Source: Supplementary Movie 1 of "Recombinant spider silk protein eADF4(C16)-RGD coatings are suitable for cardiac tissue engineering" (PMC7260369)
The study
The authors culture heart cells from 3-day-old Sprague Dawley rats on coatings of an engineered spider silk protein carrying an RGD cell-adhesion motif, or on fibronectin as the control, and compare the cells' attachment, responses to stimuli and contractile behaviour.

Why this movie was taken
It is one of four example videos (two coatings, each at 0.2% or 10% fetal bovine serum) used for motion analysis. This one should be the fibronectin control at 0.2% serum. Ventricular cells enriched for cardiomyocytes by pre-plating were seeded in chamber slides, left overnight, kept 48 h in the stated serum, then given fresh medium and left overnight again before filming. Single greyscale panel, apparently transmitted light with no fluorescent marker. The paper describes such recordings as 10 s long; no clock or scale bar is visible in the frames supplied.

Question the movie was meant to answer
Do the cells move on this coating, and if so, where, how often and how regularly?

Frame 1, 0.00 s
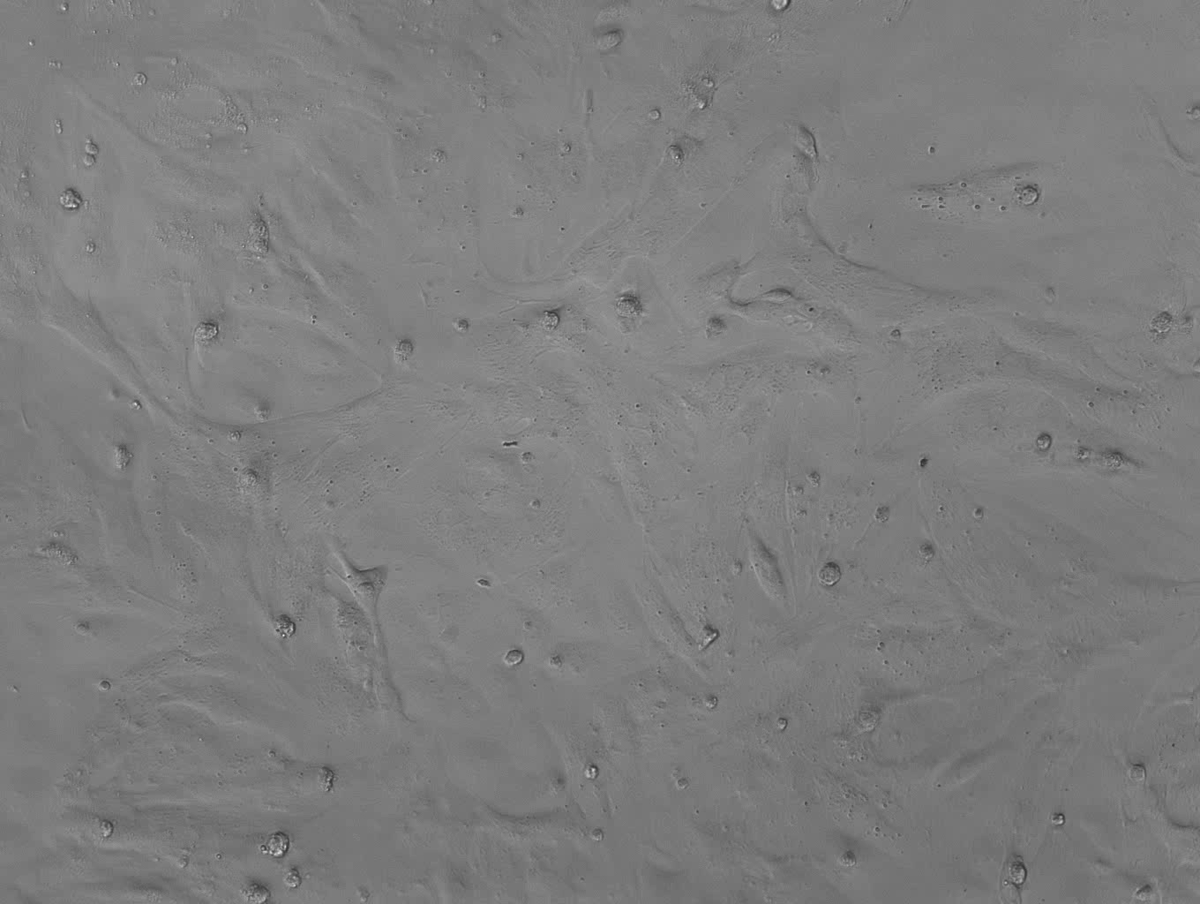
Neonatal rat ventricular cells have attached and spread into a nearly continuous, very flat sheet, probably on fibronectin, which their integrins grip through its RGD sites. Broad, overlapping cells with thin, drawn-out edges fill most of the field, so adhesion is well established several days after seeding. The granular patches are probably perinuclear cytoplasm rich in mitochondria and vesicles. Pre-plating enriches for cardiomyocytes but leaves some fibroblasts, and without a marker the two cannot be told apart reliably here. The small round, refractile bodies on the sheet are probably dead or poorly attached cells and debris; they can serve as passive tracers of any pull beneath them.

In neonatal cardiomyocytes generally, spontaneous depolarisation opens L-type calcium channels, calcium released from the sarcoplasmic reticulum lets myosin pull on actin, and the cell relaxes as SERCA and the sodium–calcium exchanger clear the calcium. Gap junctions pass the excitation on, so linked cells beat together, while adhesions carry the force into the substrate and neighbours.

The recording tests whether these cells contract, and whether they do so in isolated patches or as one coupled, regular sheet. A single frame cannot show whether they are resting or mid-beat; it gives the reference shape against which shortening will appear.

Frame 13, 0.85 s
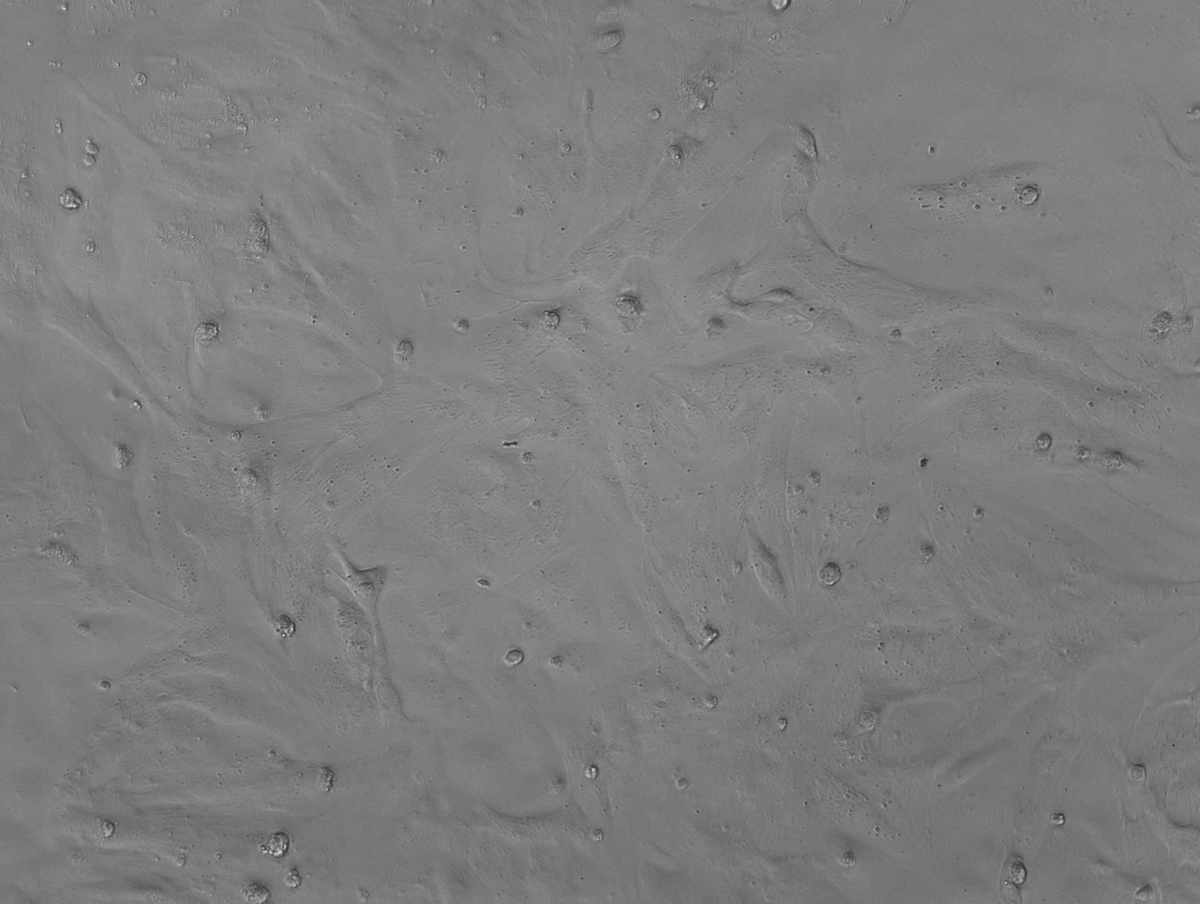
Most of the sheet is mechanically at rest, but one strip of ridged cells begins a small twitch of its own at the end of the interval. By 0.85 s the small rounded body riding on this strip has been drawn slightly toward the larger granular body at the other end, by about 0.1% of the field's width, and the fine granules between them move the same way. The arched border, the folded cell and the spindly, raised cell stay put, so the pull has not spread beyond the strip.

A local, directed pull like this probably means that one or a few cardiomyocytes have released calcium and shortened without exciting their neighbours. Spontaneous calcium release that fails to trigger a propagated action potential, or a small group of cells poorly coupled to the rest, would both look this way; the movie reports movement, not excitation. The rest of the sheet could be between beats, quiescent or largely non-contractile, and less than a second is too short to tell.

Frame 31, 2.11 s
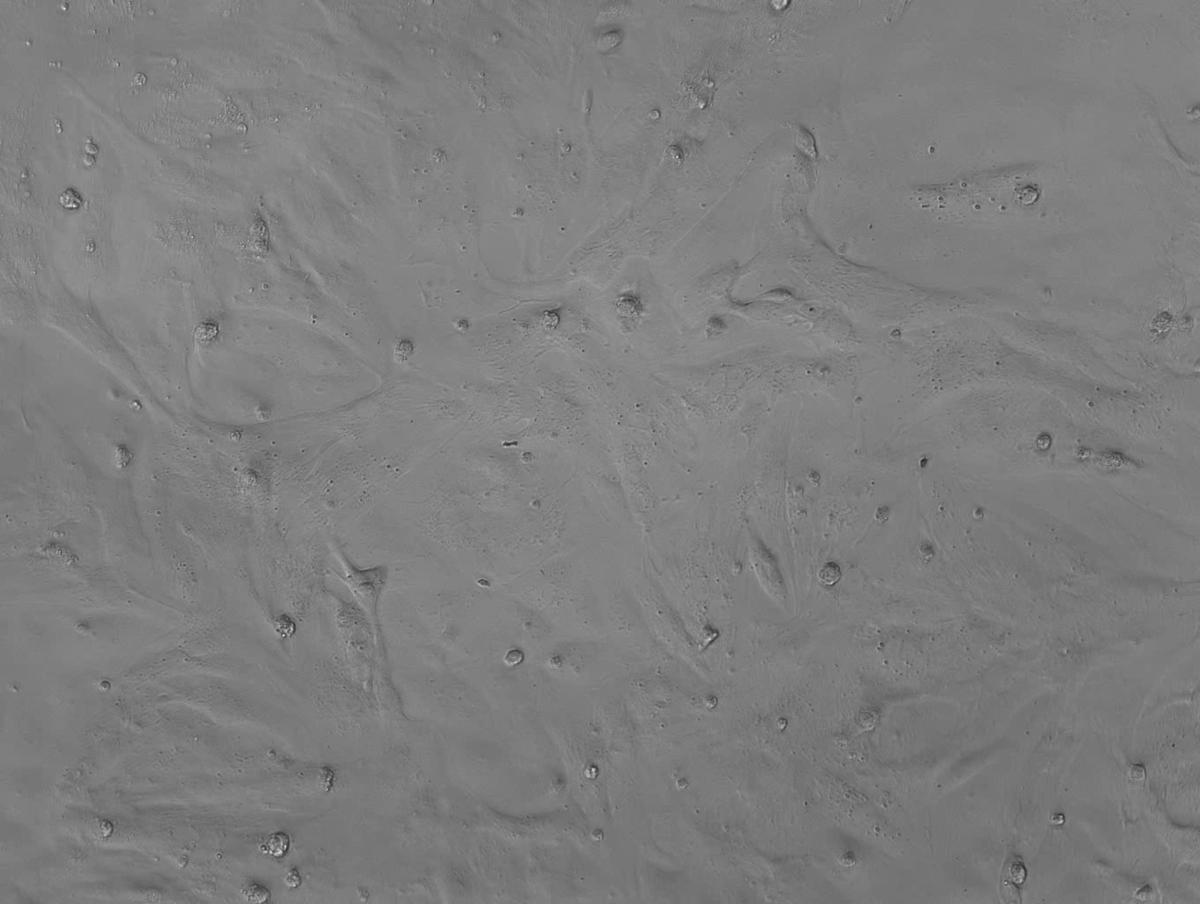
The ridged strip relaxes and the whole sheet falls still. The rounded body on the strip returns to its starting place within about 0.3 s, the elastic recoil expected as calcium is pumped back into the sarcoplasmic reticulum and cross-bridges detach. Neighbouring cells never join in, which supports a local contraction that did not propagate.

Elsewhere the arched border, the folded cells and the granular cytoplasm keep their positions, so no coordinated beat has yet occurred in about two seconds. A strong, synchronous rhythm faster than roughly one beat every two seconds is therefore unlikely. Other neonatal rat cultures often beat much faster, about 129 per minute in one study [PMC3440323]. The sheet is probably in a long diastolic pause, although a largely non-firing sheet with one active patch is also possible. The pause cannot be assigned to the low serum or the fibronectin from this movie alone.

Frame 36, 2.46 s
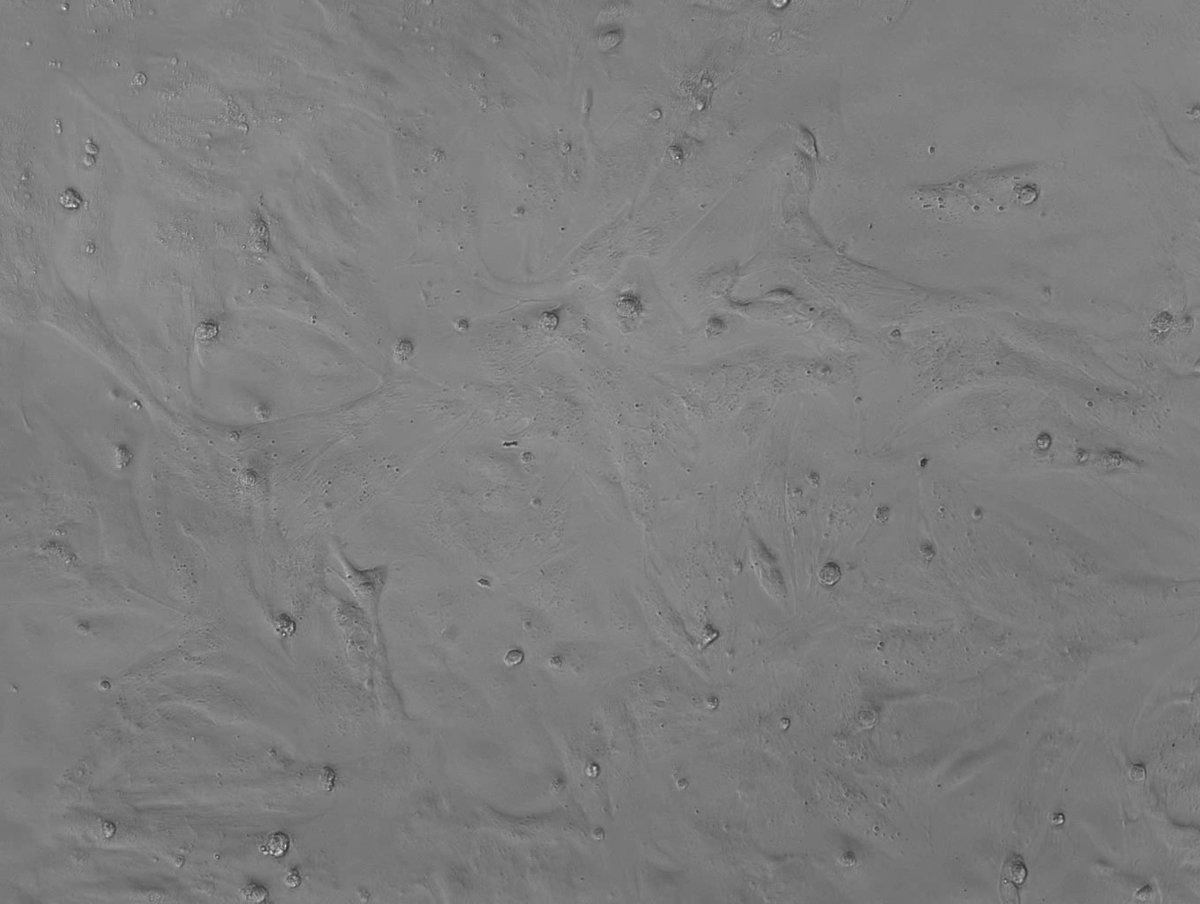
The sheet now makes a coordinated beat: cells across the whole field begin to shorten together at about 2.4 s. Within roughly one frame, ridged and granular patches in every part of the field start moving, and by 2.46 s they have covered about 85% of the distance they will be pulled. Neighbouring patches move in different directions, often converging on a granular cell body, so this is cells pulling on one another and not the dish or focus shifting.

The near-simultaneous start is what electrical coupling would give. An action potential in neonatal rat monolayers travels at about 13 cm/s [PMC5644204], fast enough to cross several millimetres within a frame, and calcium release then lets myosin shorten the myofibrils everywhere. The pull is small, at most about 0.4% of the field's width, because adhesions and non-contractile neighbours hold the cells. The smooth central area and the tip of the arched border barely move, so they are probably well anchored or non-contractile.

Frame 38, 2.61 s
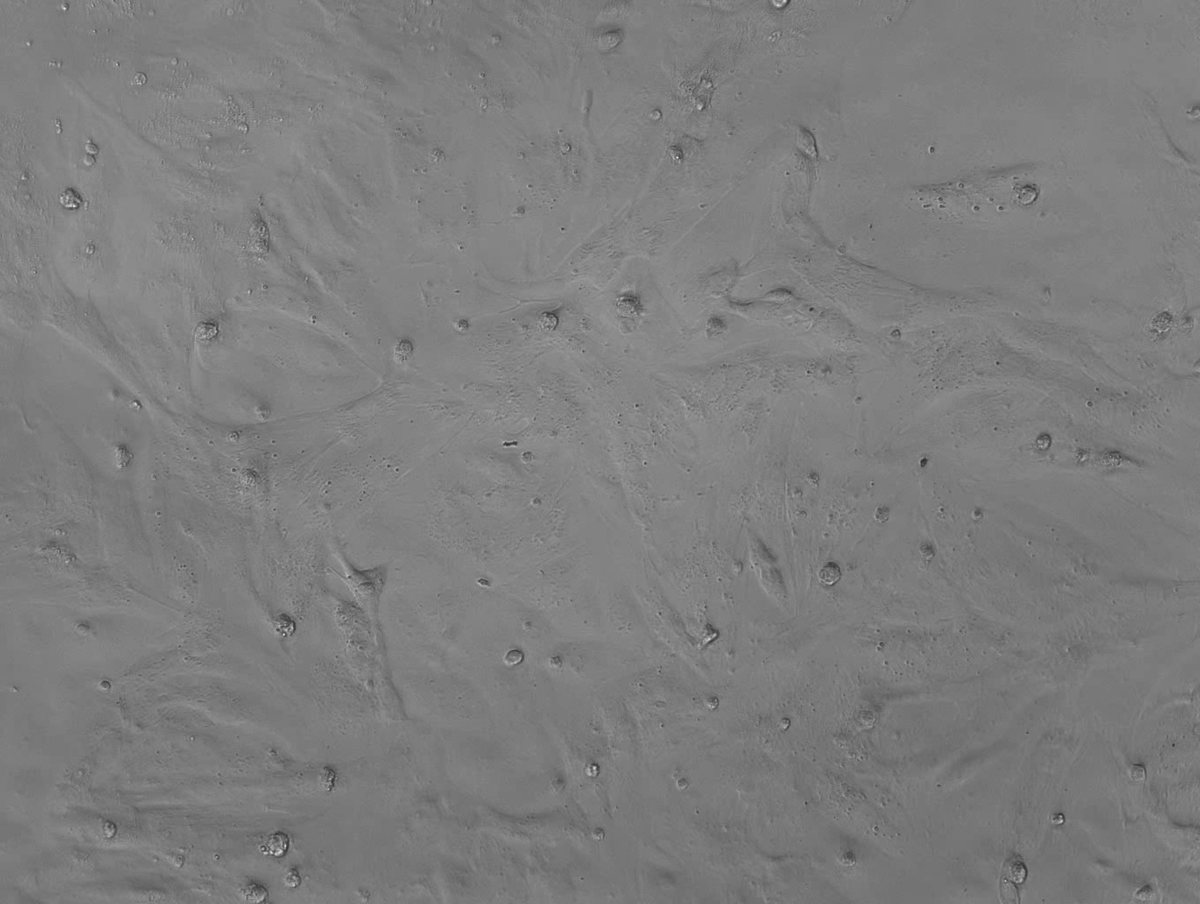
The beat reaches full shortening at about 2.54 s and is held there. In the ridged cell below the arched border, dark granules are pulled obliquely along the cell by up to about 0.4% of the field's width. The small rounded body on the ridged strip and the larger granular body beyond it now lie about 2% closer together. The isolated, very flat cell shortens too: its rounded body and the granules at its two ends are drawn toward its middle.

The rise from rest to full shortening takes only about 0.15–0.2 s, as expected when calcium enters through L-type channels, triggers sarcoplasmic reticulum release and recruits cross-bridges in all the coupled cells at once. The arched border keeps its curve and tip, so its tension is probably balanced on both sides or taken up by its adhesions. The crisper texture at this moment is an image-coding effect and does not itself report contraction.

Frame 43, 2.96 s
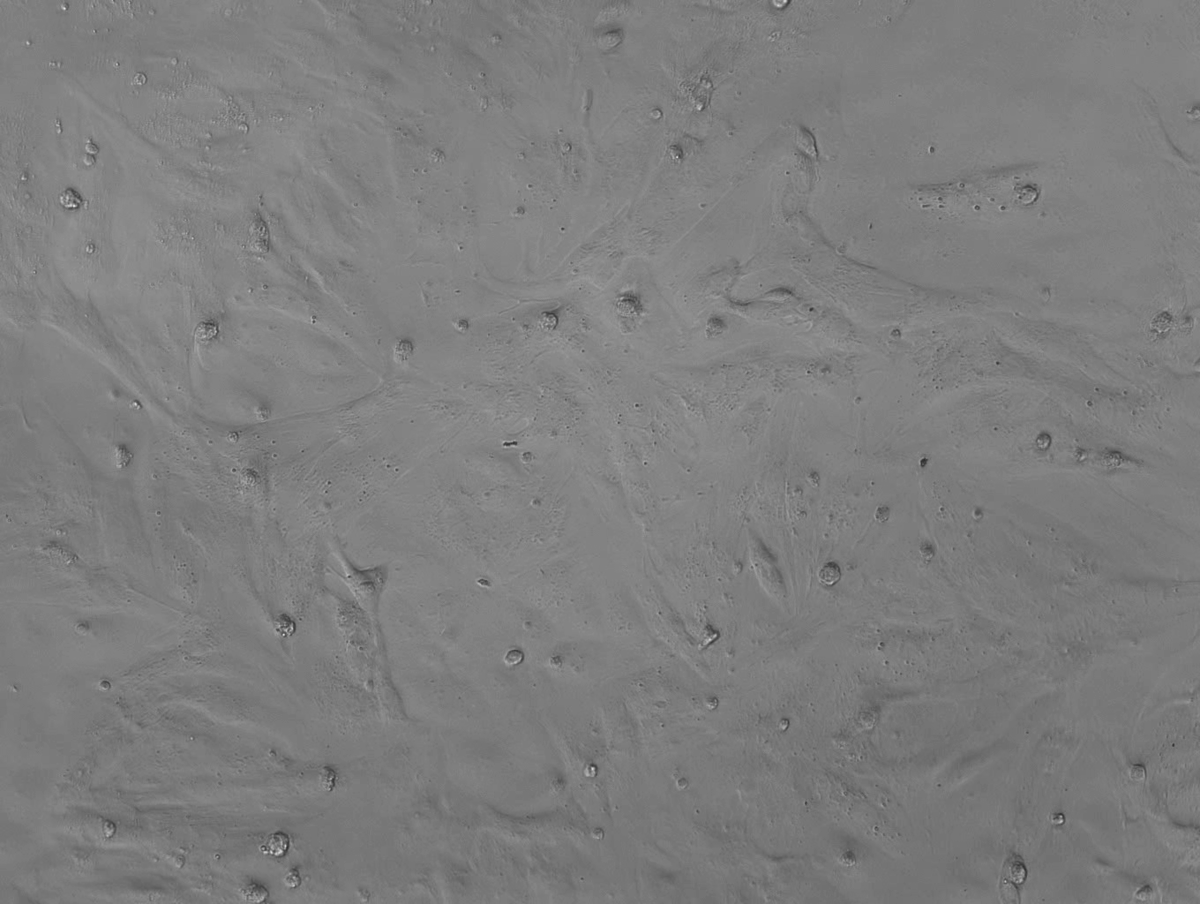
The cells hold their shortened state for most of this interval and are just starting to relax at its end. Displacement stays near its maximum until about 2.9 s, giving a plateau of roughly 0.35–0.4 s, and has fallen to about 85% by 2.96 s. The granular neighbour of the spindly, raised cell is still pulled out of its resting position, while the raised cell itself moves much less, so it may be carried passively by the cell beside it.

A plateau like this probably reflects calcium staying high enough to keep cross-bridges cycling during a prolonged action potential, with the shortening limited by taut adhesions and stretched neighbours. The first cells to let go include the isolated flat cell, which has already recovered nearly half its movement, whereas the ridged cell below the arched border is still almost fully shortened. The cells that were excited together therefore do not all relax together.

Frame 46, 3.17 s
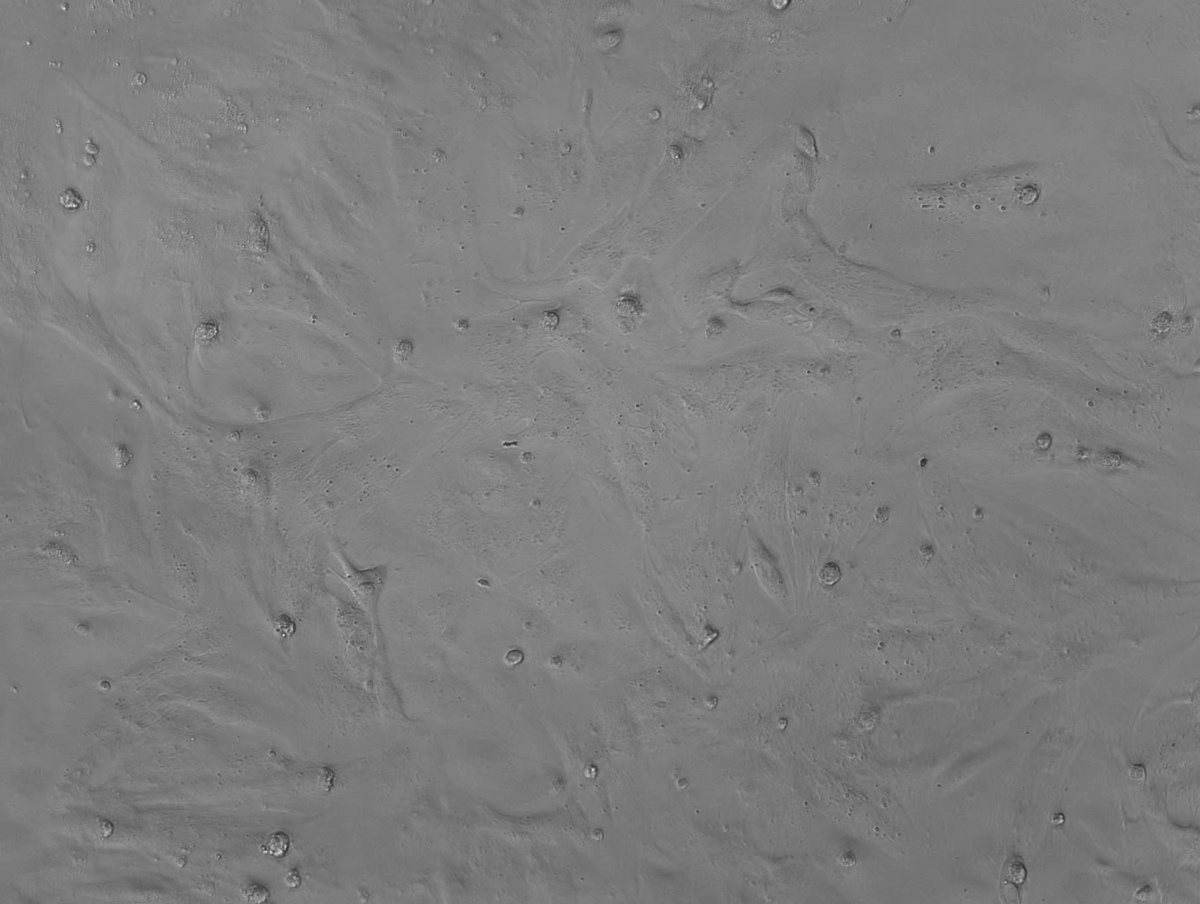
The sheet relaxes. The displaced granules, ridges and rounded bodies move back toward their resting places, passing the halfway point at about 3.06 s and reaching about a quarter of their peak displacement by 3.17 s. Each patch returns opposite to the direction of its pull, as stretched neighbours, adhesions and the cells' own elastic filaments recoil once SERCA and the sodium–calcium exchanger lower cytosolic calcium.

The shortening lasted about 0.65 s at half height, fairly long for a neonatal twitch. The return is less synchronous than the start: patches pass their halfway points over about 0.2 s, against less than 0.1 s for the onset. The isolated flat cell is nearly back, while the ridged cell below the arched border lags. Differences in action potential length, calcium removal or mechanical load between cells would each explain this, and the movie cannot separate them.

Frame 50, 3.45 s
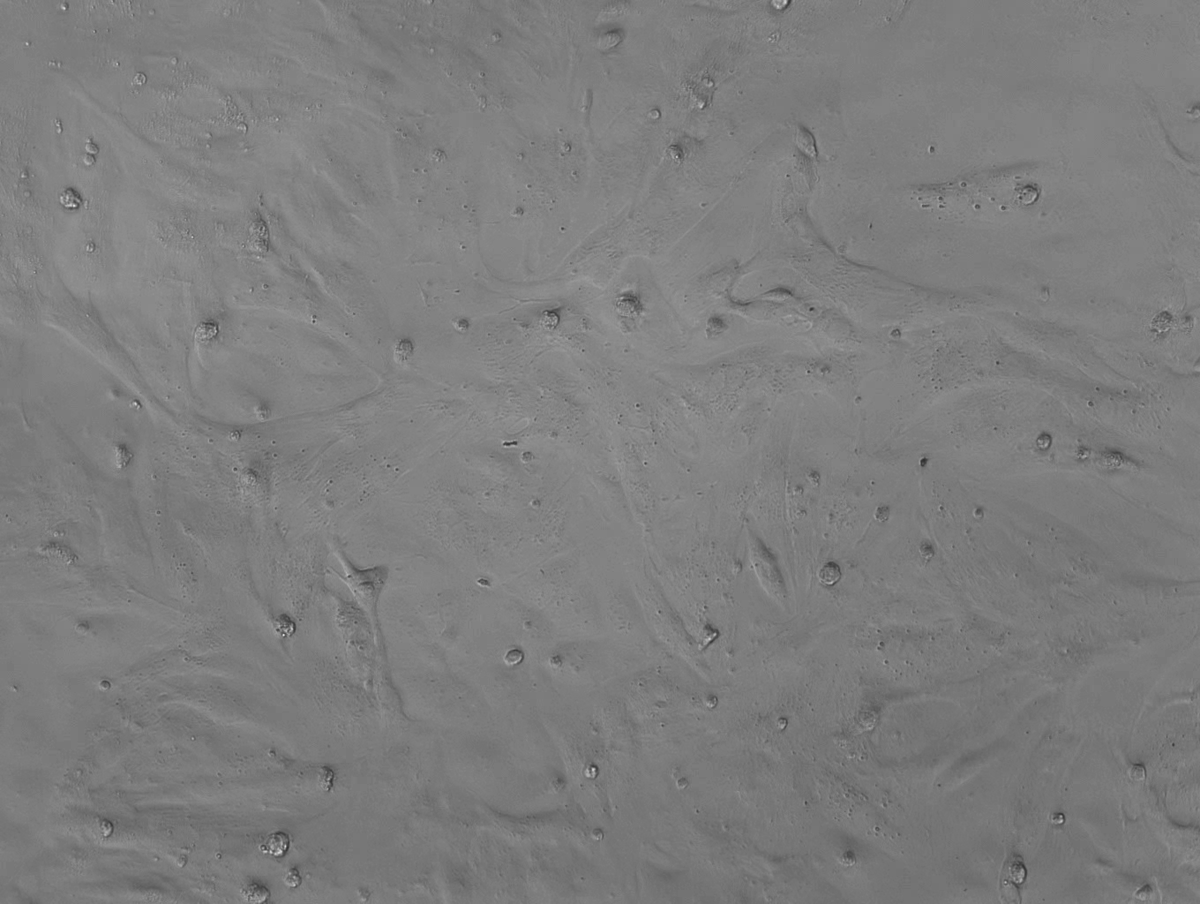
The sheet finishes most of its relaxation, slowly now. The remaining displacement falls from about a quarter of its peak to about a tenth by 3.45 s, a tail much slower than the recoil before it. This probably reflects the last calcium leaving the myofibrils and the viscous creep of cells and matrix back to their resting shape.

Around the small spindle-shaped cell, the granular patch among the straight, fine ridges, which was drawn along them during the beat, has nearly returned. The rounded body next to it hardly moved throughout, and the spindle-shaped cell moved only slightly. Pull therefore faded over a few cell widths, as it would if firm adhesions carried much of the force into the substrate. The steady ridges are probably stress fibres or tension folds that persist between beats.

